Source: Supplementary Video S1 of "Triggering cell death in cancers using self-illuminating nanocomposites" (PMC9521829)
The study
The authors link firefly luciferase to 5 nm TiO2 nanoparticles through a small linker (Dopac). The composite, TiDoL, is designed to be powered by ATP plus luciferin, without external light, and to make superoxide radicals. They test what it does to cultured cells and to tumours in mice.

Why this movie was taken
It follows living HCT116 human colon cancer cells incubated with TiDoL (150 nM in the matching figure) and ATP (20 µM), before and after injections of luciferin (15 µM each). Imaging is transmitted light on a confocal microscope: greyscale, no fluorescent marker. The main section is in McCoy's medium at ×40, stated to run from 30 min before to 180 min after activation, with three luciferin doses about 60 min apart and one frame every 20 s. The last section is a ×126 view of cells in HBSS buffer after the second luciferin dose. Title cards mark the injections; the first usable frame is a faint card that appears to read "Luciferin 2". No clock or scale bar is visible in the two frames checked.

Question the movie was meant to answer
Does cell appearance change after luciferin is added to cells with TiDoL, and if so how and when?

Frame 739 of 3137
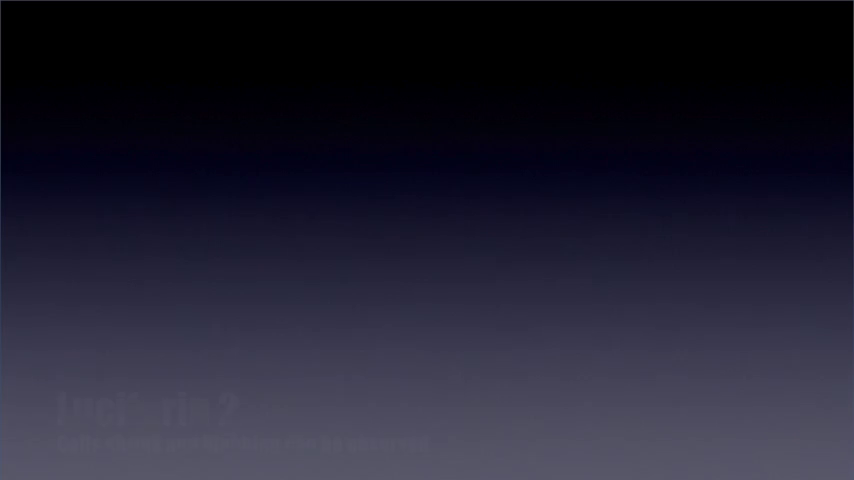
The system is a culture of HCT116 cells, a human colon cancer line that normally grows as flat, adherent epithelial islands, held to the dish by integrin adhesions and to each other by cell junctions. Their shape depends on the actin cortex, intact membranes and ATP-driven ion pumps, so unlabelled transmitted light can report rounding, blebbing, swelling or detachment, but not superoxide itself.

TiDoL supplies the stress. Luciferase uses ATP and oxygen to oxidise luciferin, and that energy is meant to excite the Dopac-modified TiO2, whose electrons would reduce oxygen to superoxide. Cells normally clear superoxide with superoxide dismutases, then remove the resulting peroxide with catalase and peroxidases. The experiment asks whether repeated luciferin doses push the cells past that defence far enough to change their appearance. Because each dose is consumed, any effect might come in pulses, and where TiDoL sits, on the membrane or inside the cell, should influence what fails first.

A faint "Luciferin 2" card hides the cells at this moment. In the sections before it, cells with TiDoL alone form a nearly gap-free, flat sheet that barely changes, and after the "Luciferin 1" card gaps open steadily while many cells round up. The next images therefore show cells already contracting after one dose, not an untreated baseline.

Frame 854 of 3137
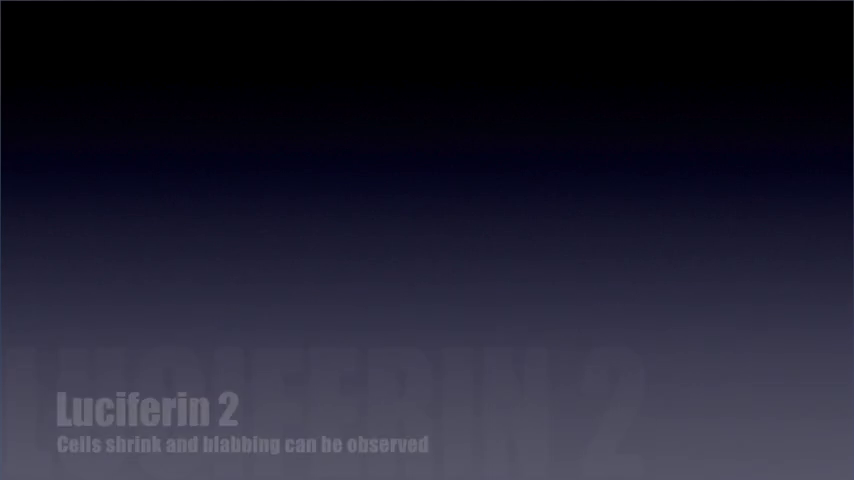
The cells stay out of view throughout this interval, so nothing new can be said about their state. The card now reads clearly "Luciferin 2", which confirms the dose, and adds that cells shrink and "blabbing" (presumably blebbing) can be observed. That is the authors' description, still to be checked against the cells.

The two changes would point to different machinery. In other cells, shrinkage can come from potassium and chloride leaving with water, while a cell that merely retracts and rounds up can look smaller without losing volume. Blebs form where the membrane separates from the actin cortex and internal pressure pushes it outward. Blebs that repeatedly retract would suggest working myosin and enough ATP, as in early apoptosis; clear blebs that keep swelling would suggest failing ion pumps or a leaky membrane. Superoxide damage could plausibly lead to either, so bleb behaviour will matter more than bleb presence.

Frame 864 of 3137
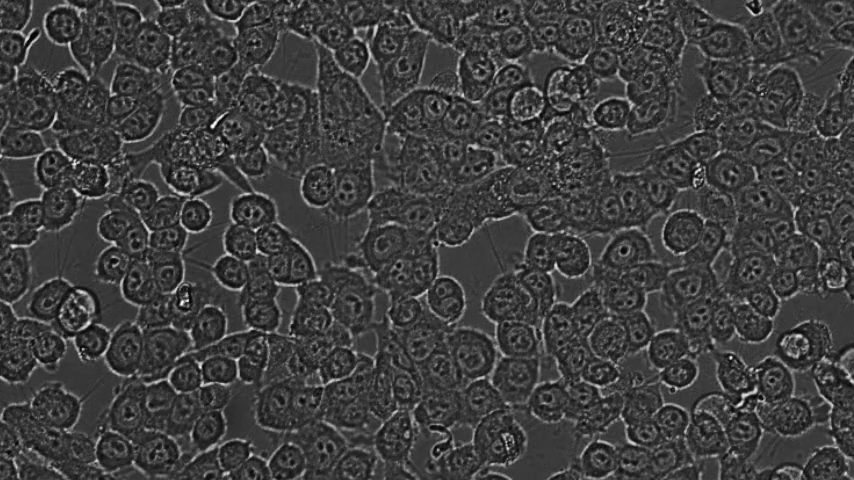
The cells now come into view as mostly living, attached islands, many of which have pulled in their edges. Individual cells are rounded and thick-rimmed, while thin straight fibres, probably retraction fibres, cross the bare gaps between islands. In other adherent cells, such fibres remain when actomyosin draws the margin inward faster than integrin adhesions release. This fits the earlier sections, where the sheet was flat and nearly gap-free with TiDoL alone and gaps opened after the first luciferin dose. The order points to the activated system, but with no cells given luciferin without TiDoL, the injection itself remains possible. Retraction alone could also explain the reported "shrinkage" without water loss.

Most nuclei still have clear outlines and nucleoli, and many neighbours stay in contact, so there is no sign of mass lysis. The response is uneven: a few cells are coarsely granular and bright, perhaps dying, and some flat cells persist. Over this short interval most cells hold their shape. One small rounded cell gains a possible bulge at its edge, but widespread blebbing has not begun.

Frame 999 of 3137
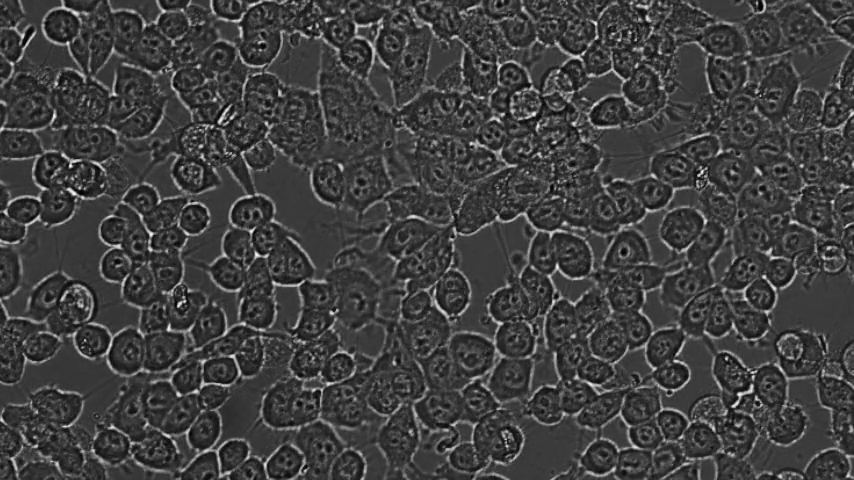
The islands are now visibly contracting: cells draw in their margins, and gaps open or widen where neighbours had been spread, notably mid-field and beside the granular cells toward the right. This directly supports the earlier reading of the fibres as retraction fibres, since new straight fibres and fringed edges now border the opening gaps. Most of the pull comes early and then slows, as expected if actomyosin tension rises and then meets the remaining adhesions, though a fading luciferin pulse could give the same course.

Many cells stay joined in compact, smooth-edged clusters, so contacts with the dish appear to give way before many cell-cell junctions. Nuclei and nucleoli remain distinct, which argues against widespread lysis. Lost footprint does not prove lost volume, because cells may simply be thicker. Small round bodies sit at a few edges, but I see no general blebbing. Oxidative stress can drive such contraction, but without a control, so might the injection itself.

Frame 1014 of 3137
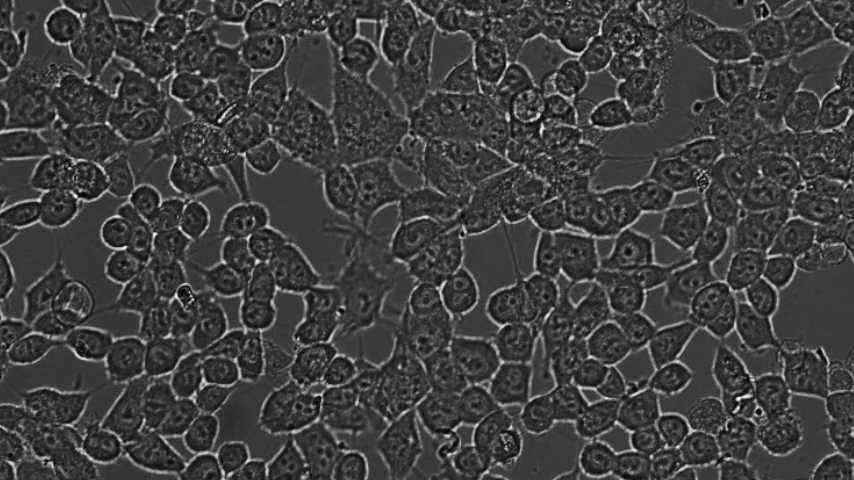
The culture is now under tension rather than simply rounding up. Many cells that were round become angular, with pointed corners and concave edges, while a flat mid-field cell collapses into a star with spiky arms. In other adherent cells, this geometry arises when actomyosin pulls the edge inward between points still held by adhesions or neighbours. Bare spaces beside the star-shaped cell and near the top grow clearer, so margin retraction continues there. Yet some new corners reach toward neighbours, as would also happen with partial respreading as the luciferin pulse fades. These frames cannot separate the two.

The change arrives as one step across a sharp refocus, so culture time may be hidden here and its pace cannot be read; rim thickness and contrast are also poor guides to cell state. I would withdraw my suggestion that bright, granular cells were dying on brightness alone: at least several are rounded cells sitting higher than the layer, possibly mitotic or loosely attached. Nucleoli remain distinct in most cells, and no general blebbing or lysis has appeared.

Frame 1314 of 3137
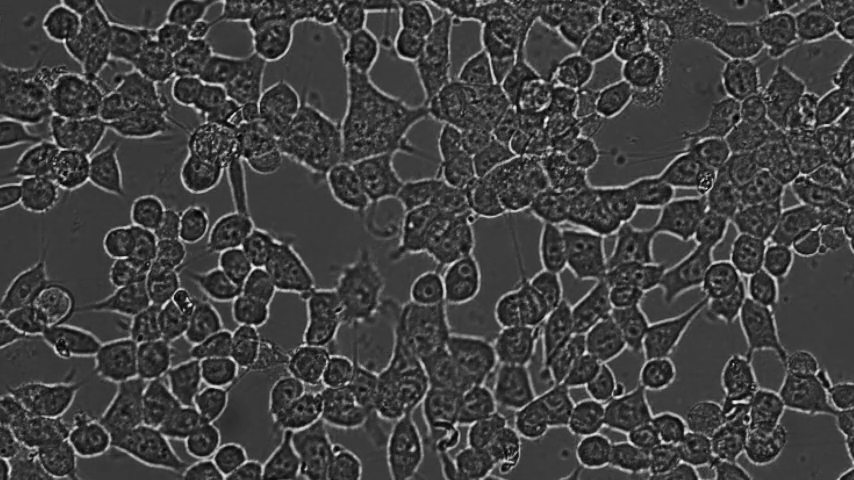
The islands keep contracting, and the response now reaches cell-cell contacts. On the left, a granular cell that had been touching its flat neighbour pulls away and rounds up. The break comes late, after a slower narrowing, and fibres span the new gap, as expected when actomyosin tension builds until a contact yields. Below them, a clump of rounded cells stays joined while the bare space around it widens. Mid-field, the star-shaped cell draws in its arms, and a broad flat cell above gains concave, thick-rimmed edges.

Net widening argues against the general respreading I offered earlier, and against a response that simply fades with the luciferin pulse. Sustained tension or weakened adhesion from oxidative damage is plausible, but unproven without a control.

Beside that broad flat cell, a free fibre swings back and forth in the gap and, at the end, curls into a loop. It was probably a retraction fibre whose far anchor let go, which would make matrix adhesions a yielding point too. The loop should not be counted as a bleb. Nucleoli remain visible in many cells, so widespread lysis or blebbing still has not occurred.

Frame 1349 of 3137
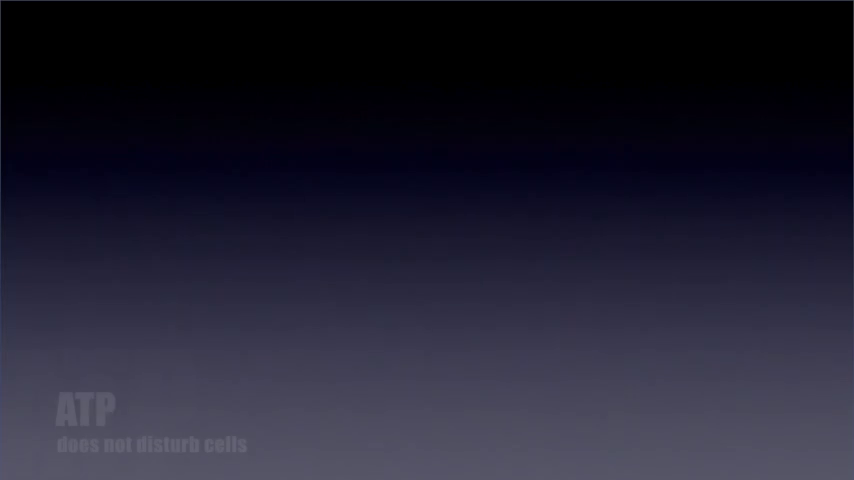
The contracted islands hold their shape until the cells leave view. The compact left-hand cluster stays joined, the detached granular cell stays round, fibres still span the gaps, and nucleoli remain distinct. Tension and remaining adhesions therefore seem near balance, at least over this short stretch, with no sign of respreading or a new wave of rupture. The looped fibre beside the broad flat cell curls up further into a small hook instead of swelling, as a released fibre would and a bleb would not.

The faint new card reads "ATP does not disturb cells", a claim still to be tested. ATP fuels luciferase but is also a signal: in other epithelial cells, micromolar extracellular ATP can raise calcium through P2Y receptors and alter contractility, while P2X7-driven blebbing usually needs much more. If ATP is now added to these cells, quiet shapes would argue against ATP or the addition itself as the main trigger. Renewed contraction could mean leftover luciferin was waiting for fuel, or purinergic signalling.

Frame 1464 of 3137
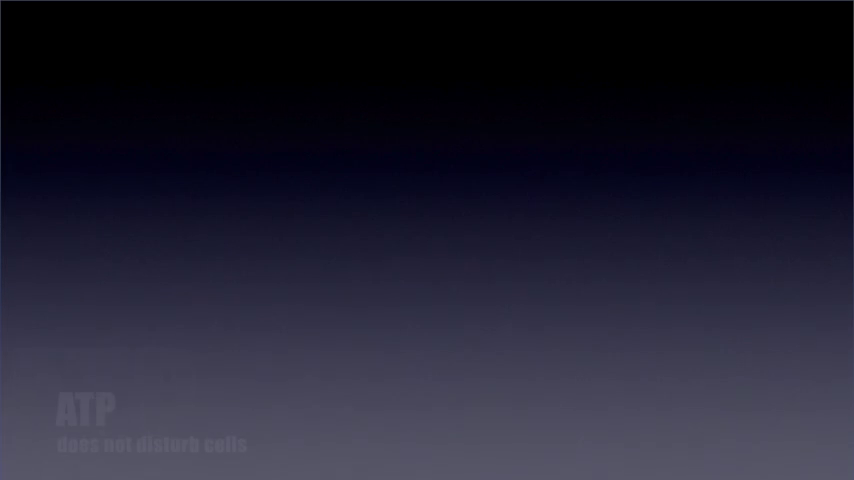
The cells stay out of view for the whole interval, so their contraction can be neither followed nor ruled out. The card is now fully legible as "ATP does not disturb cells", but it does not say whether the same contracted islands will return or how long they have had to recover.

That matters for the test. Islands already pulled in have little margin left to retract, so quiet shapes in them would be weaker evidence than quiet shapes in well-spread cells. Unchanged outlines would also not exclude a brief calcium signal through P2Y receptors.

ATP crosses intact membranes poorly, and cytosol normally holds millimolar ATP, far above the 20 µM dose. Added ATP should therefore mainly fuel TiDoL outside cells or on their surface, while any TiDoL in the cytosol would probably be limited by luciferin instead. Surface ectonucleotidases may also shorten the supply.

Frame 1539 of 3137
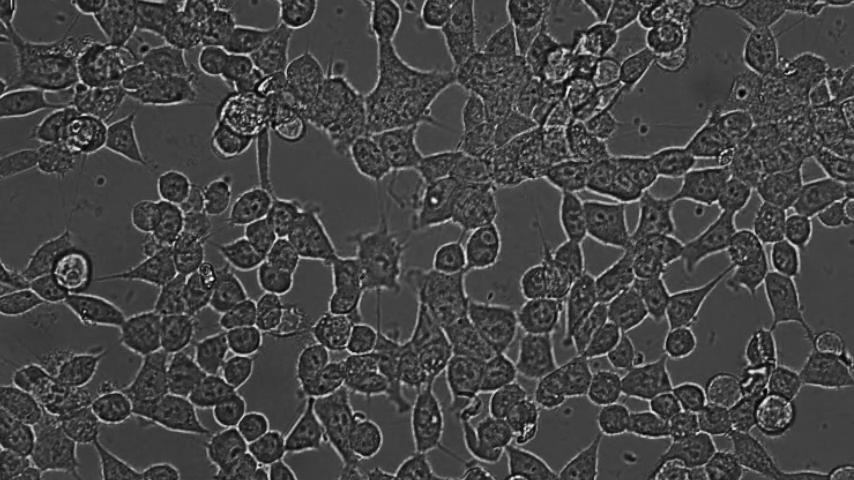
The islands return still contracted and stay quiet. They appear to be the same cells, judging by the spiky star-shaped cell mid-field and the round granular cell on the left. The star keeps its fringed arms, straight fibres still cross the gaps, clusters remain joined and nucleoli stay distinct. Tension and the remaining adhesions therefore still seem balanced, with no new retraction, blebbing or respreading.

A bright patch crosses the field within a few frames, covering one part and then another. A lamp flicker would brighten all cells together, so something probably passes through the light path, and the ATP addition is the likeliest candidate. No margin moves in the frames around it. If this is the addition, neither ATP nor the handling quickly alters these cells, which fits the authors' claim. The support is limited, because cells already this retracted could hide a small contractile response, and a P2Y calcium signal could pass without any shape change. Even so, flat cells in the upper islands keep wide footprints, so they still have margin to lose, and they do not lose it here. Persistent contraction after the earlier dose suggests that any recovery is slow.

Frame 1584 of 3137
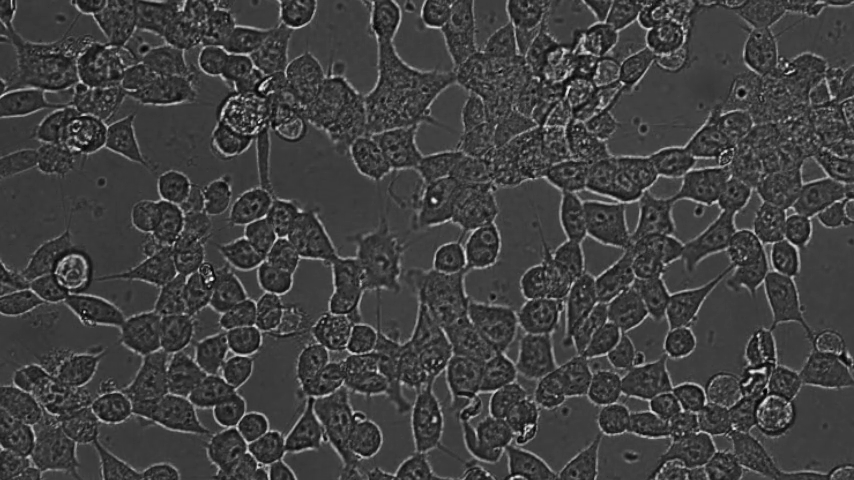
The cells hold the same tense, contracted shape, and no second response begins. On the right, a tapered cell keeps its long, straight process stretched across a gap to its neighbour, and a thin strand still joins other cells around the adjoining space. These bridges neither snap, thicken nor slacken, so contractile pull and the remaining attachments are probably still balanced. Rising tension would be expected to break or shorten some of them, and relaxation should let margins creep back into the gaps.

The pale, rounded bodies beside the granular cell at the lower right also keep their size. If they are blebs or swollen cells, water is not entering them fast enough to show here.

This extends the quiet period under the ATP claim, but only modestly: the interval may cover just a few minutes of culture time, and the frames do not show whether ATP has been added. A slow response could still follow.

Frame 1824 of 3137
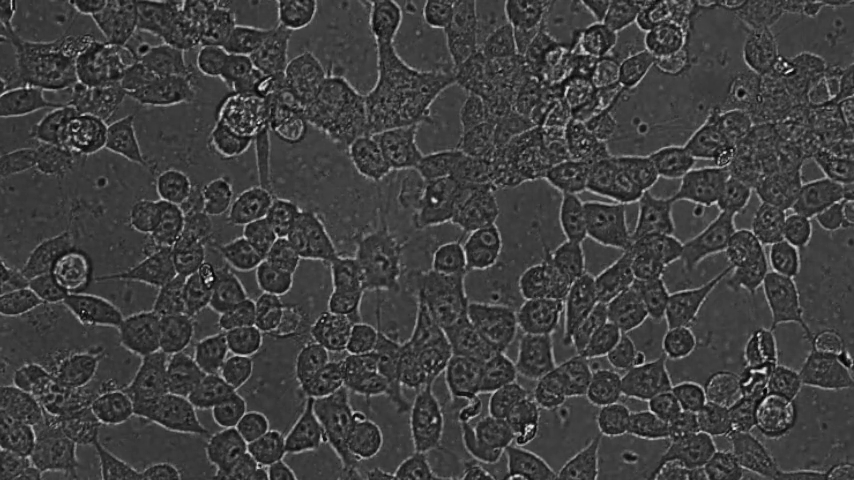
The contracted islands stay quiet over this longer stretch, with no retraction, respreading, swelling or blebbing that stands out from a slight focus drift. Cells around the small gaps right of centre keep the same corners and contacts, the tapered cell keeps its long process, and nucleoli remain distinct. One straight fibre there looks fainter, but its cell does not move, so focus explains this better than release of an adhesion.

This strengthens the case that no delayed shape response occurs in this section, though the frames still do not show when ATP arrives.

I earlier read the stillness as active tension balanced by adhesions, but stillness alone cannot show that. Living epithelial margins usually ruffle and creep over tens of minutes, so either little culture time passes here or the cytoskeleton has stalled. Severe ATP loss inside the cells, for example, could lock myosin onto actin and preserve this shape, although intact outlines and the absence of swelling give no support to pump failure.

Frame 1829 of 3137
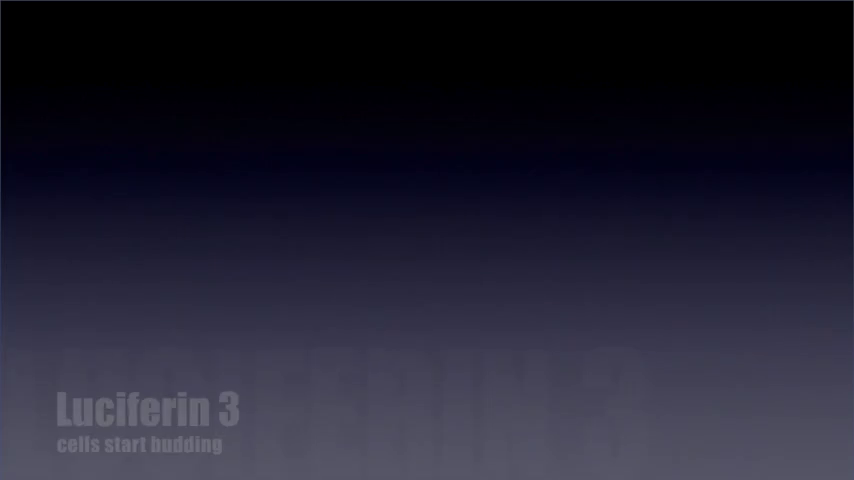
The cells leave view still contracted, joined and largely smooth-edged, and the new card reads "Luciferin 3, cells start budding". No response to the third dose can be seen yet. "Budding" is the authors' word; in human cancer cells it presumably means blebs or pinched-off apoptotic bodies, not division.

The dose offers a useful test of the quiet period. If the cells respond now after staying still under the ATP card, luciferin was probably limiting, although accumulated damage or the injection itself could also contribute. Blebs that grow and then retract would argue against the locked, ATP-starved cytoskeleton I raised, because retraction needs a rebuilt actin cortex and working myosin. Blebs that only swell would fit a failing cortex or ion pumps. The pale spheres beside the granular cell at the lower right were already present, so they should not be counted as new budding.

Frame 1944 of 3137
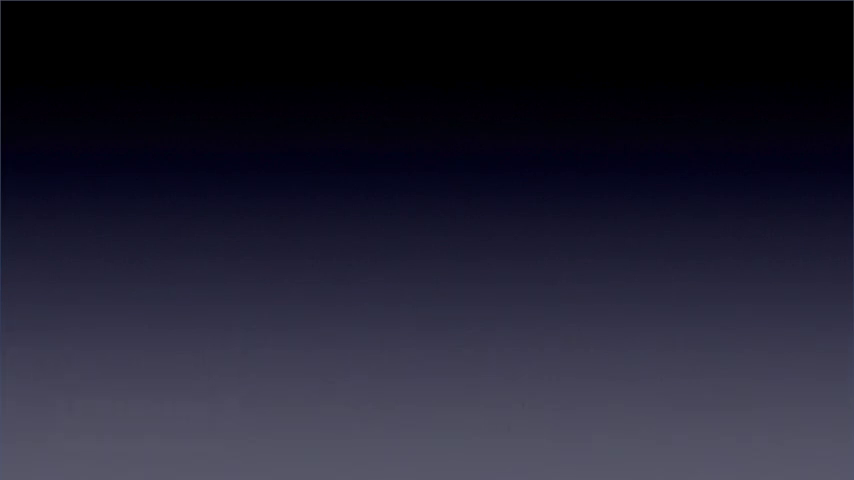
The cells stay out of view while the "Luciferin 3, cells start budding" card fades, so neither budding nor any further contraction can be judged. The frames also don't show how much culture time is hidden here, so a changed shape when the cells return would not by itself time the response.

That matters because a late response need not belong to the third dose. If doses are about 60 min apart as stated, the first came roughly two hours earlier. In other cells, oxidative damage can take hours to make mitochondria release cytochrome c; caspase-3 then cleaves ROCK1, which drives myosin and sustained blebbing. Budding could therefore be a delayed result of earlier doses. Direct damage to membrane or cortex would more plausibly act within minutes. Scattered, unsynchronised onset would suggest the delayed route, while many cells budding together soon after injection would favour the new dose, or its handling.

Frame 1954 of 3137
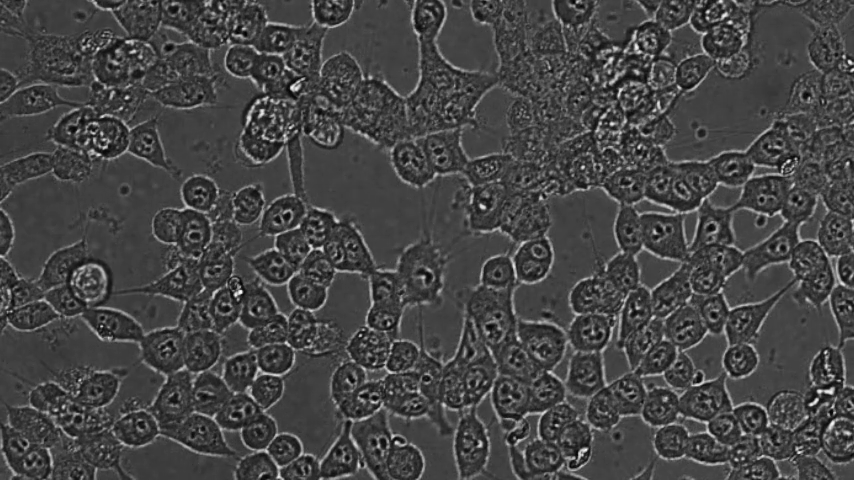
The cells return in the same contracted state, with no budding yet. The star-shaped cell, the round granular cell on the left and the tapered cell with its long process are all recognisable. Right of centre, the chain of joined cells still borders the same small gaps, with the same corners and straight fibres. Margins are therefore a usable reference for the third dose, though the frames do not show whether luciferin has arrived.

The nuclei are less certain. Nucleoli in several cells, including the star-shaped one, look darker than under the ATP card and are still darkening. A new focal plane after the hidden interval could do this, but so could the start of a nuclear response, so nuclear texture is not a clean baseline.

Contraction may have primed these cells. In other cells, myosin tension in the cortex raises internal pressure, so a local tear or detachment of the cortex readily inflates a bleb. Such blebs often grow within about 30 seconds and retract over a minute or two, so at 20 s per frame dynamic blebbing should look like flickering edges, while swelling should build steadily. Smooth margins show neither so far, and the small curled bodies along the lower edge are already present, so they are not new buds.

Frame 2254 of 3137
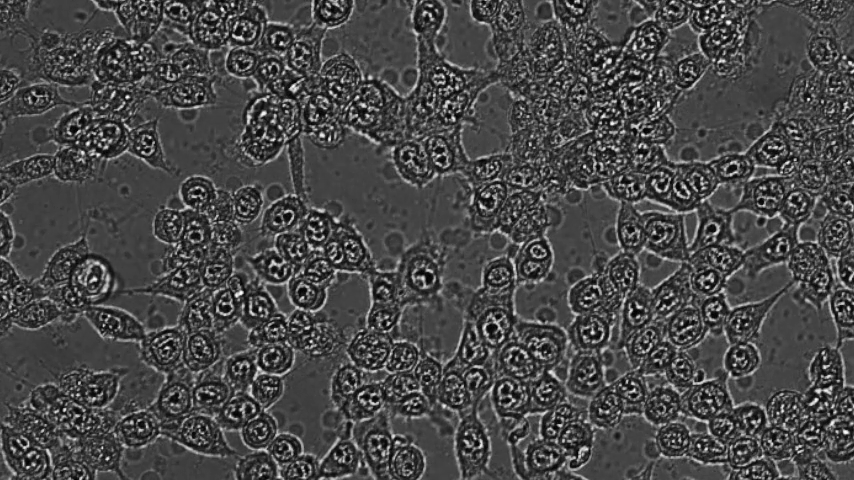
The cells now cross into a new state, and their nuclei change before their margins do. First, nuclear outlines and coarse dark inclusions sharpen across the whole field, even in flat cells where they were obscure. Then pale, thin-walled spheres appear against margins that had been smooth, enlarge, and persist without shrinking back, while cell bodies, fibres and the tapered process barely move. Most of this comes early; the rest of the interval is nearly a plateau.

Nuclear contrast rises by more than half, yet a refractile dead fragment among the same cells keeps its contrast, so a focus shift does not explain the change. Chromatin clumping or diluted cytoplasm could. In other cells, chromatin compacts when ATP is depleted, with freed polyamines and divalent cations as a suggested cause (PMC3694102), and short oxygen and nutrient deprivation also compacts it (PMC4635527), so failing energy supply is a plausible guess here.

The spheres support the authors' "budding", but not the flickering blebs of an active cortex. Water entry through a leaky membrane or failing pumps, with too little cortex repair to pull blebs back, is more likely. Near-synchronous onset favours direct damage around the third dose over scattered apoptosis, unless an edit hides slower development. Blebs alone do not prove death; a membrane-permeability dye would test it.

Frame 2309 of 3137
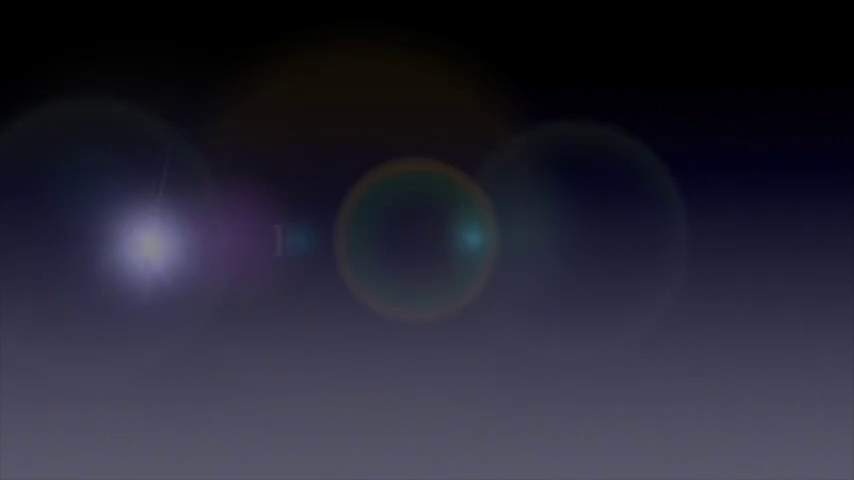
The blebbed cells now sit at a plateau: faint spheres stay beside the same margins without growing, retracting or floating off, and the clumped nuclear texture persists. The round granular cell keeps its shape, and the thin process reaching from its cluster toward the neighbouring island neither snaps nor shortens. Because the spheres hold their place relative to cells, attached blebs remain likelier than drifting debris, though not every one visibly joins a cell.

The absence of retraction still argues against active, myosin-driven blebbing. Swelling could stop because water entry has balanced, or because the membrane has become leaky enough to lose the solute difference that drew water in; in the second case the cells would be near death or dead. However, little culture time may have passed.

A card with no readable text then hides the cells. If the HBSS close-up follows, it belongs to the second dose in a different buffer, so it should not be read as the next stage of these cells.

